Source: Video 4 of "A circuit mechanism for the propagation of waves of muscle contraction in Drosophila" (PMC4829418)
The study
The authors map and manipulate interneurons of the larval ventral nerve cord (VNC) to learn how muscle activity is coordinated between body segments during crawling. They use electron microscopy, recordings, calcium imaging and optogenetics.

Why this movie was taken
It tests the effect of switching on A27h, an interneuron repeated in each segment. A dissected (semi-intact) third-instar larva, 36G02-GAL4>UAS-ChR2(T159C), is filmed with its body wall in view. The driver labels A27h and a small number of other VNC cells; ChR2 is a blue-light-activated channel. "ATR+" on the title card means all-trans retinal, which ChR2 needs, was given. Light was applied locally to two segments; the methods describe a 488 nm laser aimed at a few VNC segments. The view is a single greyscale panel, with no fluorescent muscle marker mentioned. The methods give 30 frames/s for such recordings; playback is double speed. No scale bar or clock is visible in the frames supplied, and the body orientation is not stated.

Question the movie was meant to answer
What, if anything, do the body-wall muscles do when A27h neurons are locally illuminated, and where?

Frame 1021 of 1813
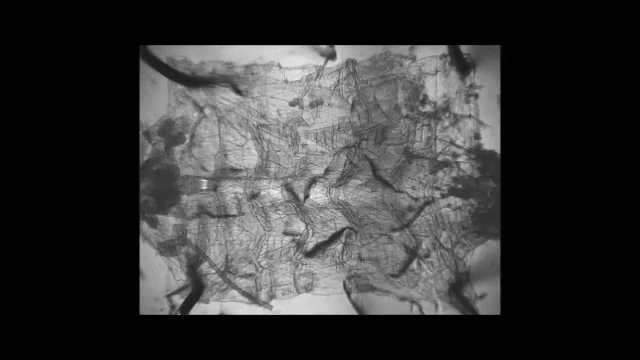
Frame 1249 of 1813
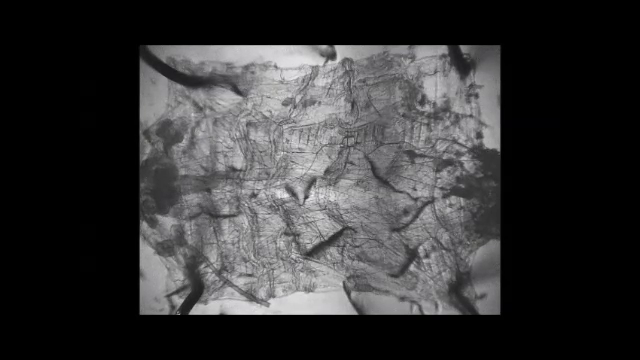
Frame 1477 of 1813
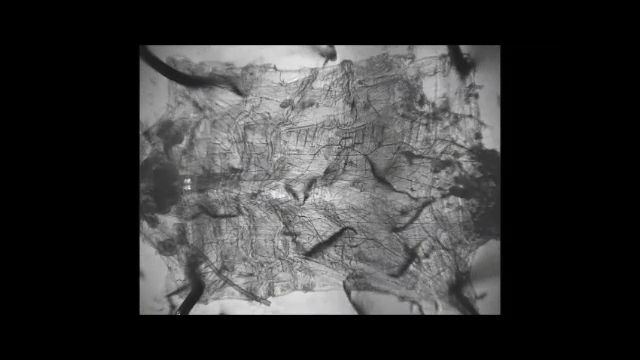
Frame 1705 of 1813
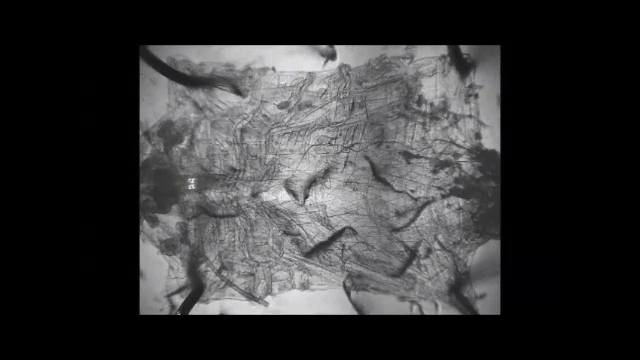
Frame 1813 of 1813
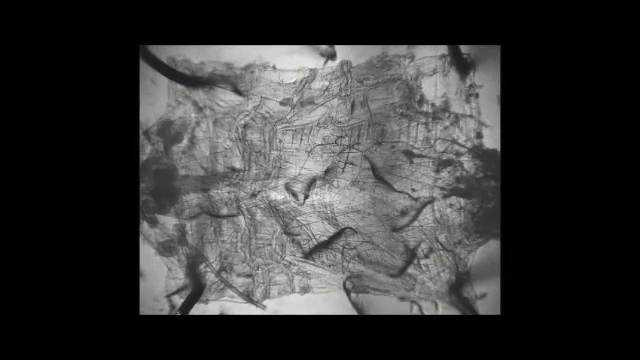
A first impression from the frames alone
In the third stepped-light sequence, a contraction sweeps tail to head faster than the light and reaches anterior segments ahead of it. Seen: at 1605 the anterior wall is stretched by a posterior pull. By 1657 a dense, folded band lies just behind the brain, while the light spot on the cord has moved only slightly headward. In cycles one and two, similar light positions gave a gradual handover with far less anterior crowding (1088-1139, 1347-1398). Established: A27h is an excitatory premotor cell active in forward crawling, and GDL inhibition normally delays the next segment forward. Inference: the same type of light input produced two outcomes, local drive or a self-propagating wave. This could mean that repeated A27h activation brings the crawling circuit to a threshold. A spontaneous wave coinciding with the step, or sensory feedback from the strongly stretched anterior wall, would also fit. It happened once in three cycles.

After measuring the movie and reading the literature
Contraction wave outruns stepping light, once in three
When a light spot was stepped slowly along a fly larva's nerve cord in the same way three times, the muscles relaxed and shifted gradually in two runs, but in one run a contraction wave swept to the front of the body while the light had hardly moved.

A fly larva crawls forward by passing a wave of muscle contraction from tail to head. A27h neurons, repeated in each segment, excite motor neurons. In the second half of Video 4, a light spot is stepped tail to head along the cord of one dissected larva carrying ChR2 in the A27h driver line. The sequence runs three times. There is no dark, no-retinal or light-stopped control, so the cause of what follows is untested.

The observation holds, in 1 of 3 sequences. The light is practically identical each time. In runs one and two the posterior wall contracts at light-on, then relaxes in small headward pulses over about a hundred frames. In run three a strong contraction starts in the tailward segments and its peak motion reaches the wall behind the brain about 28 frames later, while the light covers about 9% of its path. Peak wall speed is three to four times higher.

It is a travelling contraction, not just tissue springing back. Shortening moves headward with re-lengthening behind it, a dark contracted band moves too, and both wall halves agree. Its pace is a little below that of seven forward-wave episodes in Video 7, with uncalibrated magnification.

What released it is open. The pull at light-on grew across runs, and the anterior wall was stretched more in run three. But stretch did not rise steadily, and a second registration did not recover it. Small pulses occur at the same phase in the other runs, yet locking to light steps is weak. On fine timing, the wave begins at, or about four frames before, the visible step, which corrects my first draft. Steps are frequent, so a spontaneous wave would lie within eight frames of one almost half the time. I rate light release and coincidence nearly even. A27h specifically cannot be credited, as the driver labels other cells. Later light steps moved the wall little, but it was already displaced headward, so a refractory period is not shown.

The passages read describe local contraction under local light, not this sequence; Figures 5-7 and two supplements do not plot it. The kind of event is known: a model launches waves by driving the tail segment, and in already crawling larvae waves outrun slow light stepped over sensory neurons. What remains new is one unreported event with a premotor driver line, worth a controlled repeat.

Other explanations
1. Spontaneous forward wave, unrelated to the light (~43%). For: forward waves occur in the Video 7 dissected larvae; a randomly timed onset lies within 8 frames of one of these 36-frame-spaced steps about 45% of the time, so timing is poor evidence. Onset slightly before the step favours this. Against: no second wave in ~890 frames and the shared phase with small pulses. Only ~125 frames are dark and they show no wave, too few to set a rate.

2. Elastic recoil alone (~5%). Against: sequential peaks from x=280 to x=80 and shortening ahead of relaxation. Recoil may add to the speed.

3. Different light in cycle 3 (~2%). Against: spot position and brightness match; actual laser power at the tissue is not measurable.

4. Splice or tracking artefact (<1%). Against: smooth frame differences, steady spot, agreeing flow and darkness measures.

5. If light-triggered, other R36G02 cells or a blue-light sensory response rather than A27h: not excluded.

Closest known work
Nearest, opened: PMC7721879. Intact larvae, OLED light stepped along the abdomen on sensory neurons. Posterior stimulation evokes forward waves; with slow steps, larvae already crawling progress with fast forward waves instead of following the light, while quiescent ones entrain at first. Same: wave decoupled from slow stepped light. Differs: sensory neurons, not a premotor driver line. Left as new: one such event, in one dissected larva, with light on the cord of an A27h driver.

PMC3616270 (opened): model in which drive to the tail segment above threshold launches a forward wave. No A27h experiment.

PMC4965782 (opened): local CLI activation in dissected larvae contracts 2-3 matching segments; no evoked wave in passages read.

PMC12463391 (opened): posterior Wave neurons elicit forward locomotion; different cell.

PMC6572865 (opened): places A27h in feed-forward propagation; no local A27h activation in passages read.

PMC3247229, PMC4637366: abstracts only.

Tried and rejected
Withdrawn: "onset 4-8 frames after a step", and loss of response to later steps. After the sweep, later motion is small (0.8 px at phase 112-164 versus 4.0 and 4.0), but the wall already stood in the headward position the other cycles reached only later, so refractoriness is not shown.

Against a steady build-up: anterior stretch was not larger in cycle 2 than 1, and headward motion before phase 72 was smallest in cycle 3 (0.71 versus 1.32, 2.25). Resting posture also drifted up to 1.7 px between cycles.

Rejected: splice, changed light position, recoil alone. Failed: cv2 script, larva 1 light detection and baseline registration of the stretched wall. Literature searches: checks.

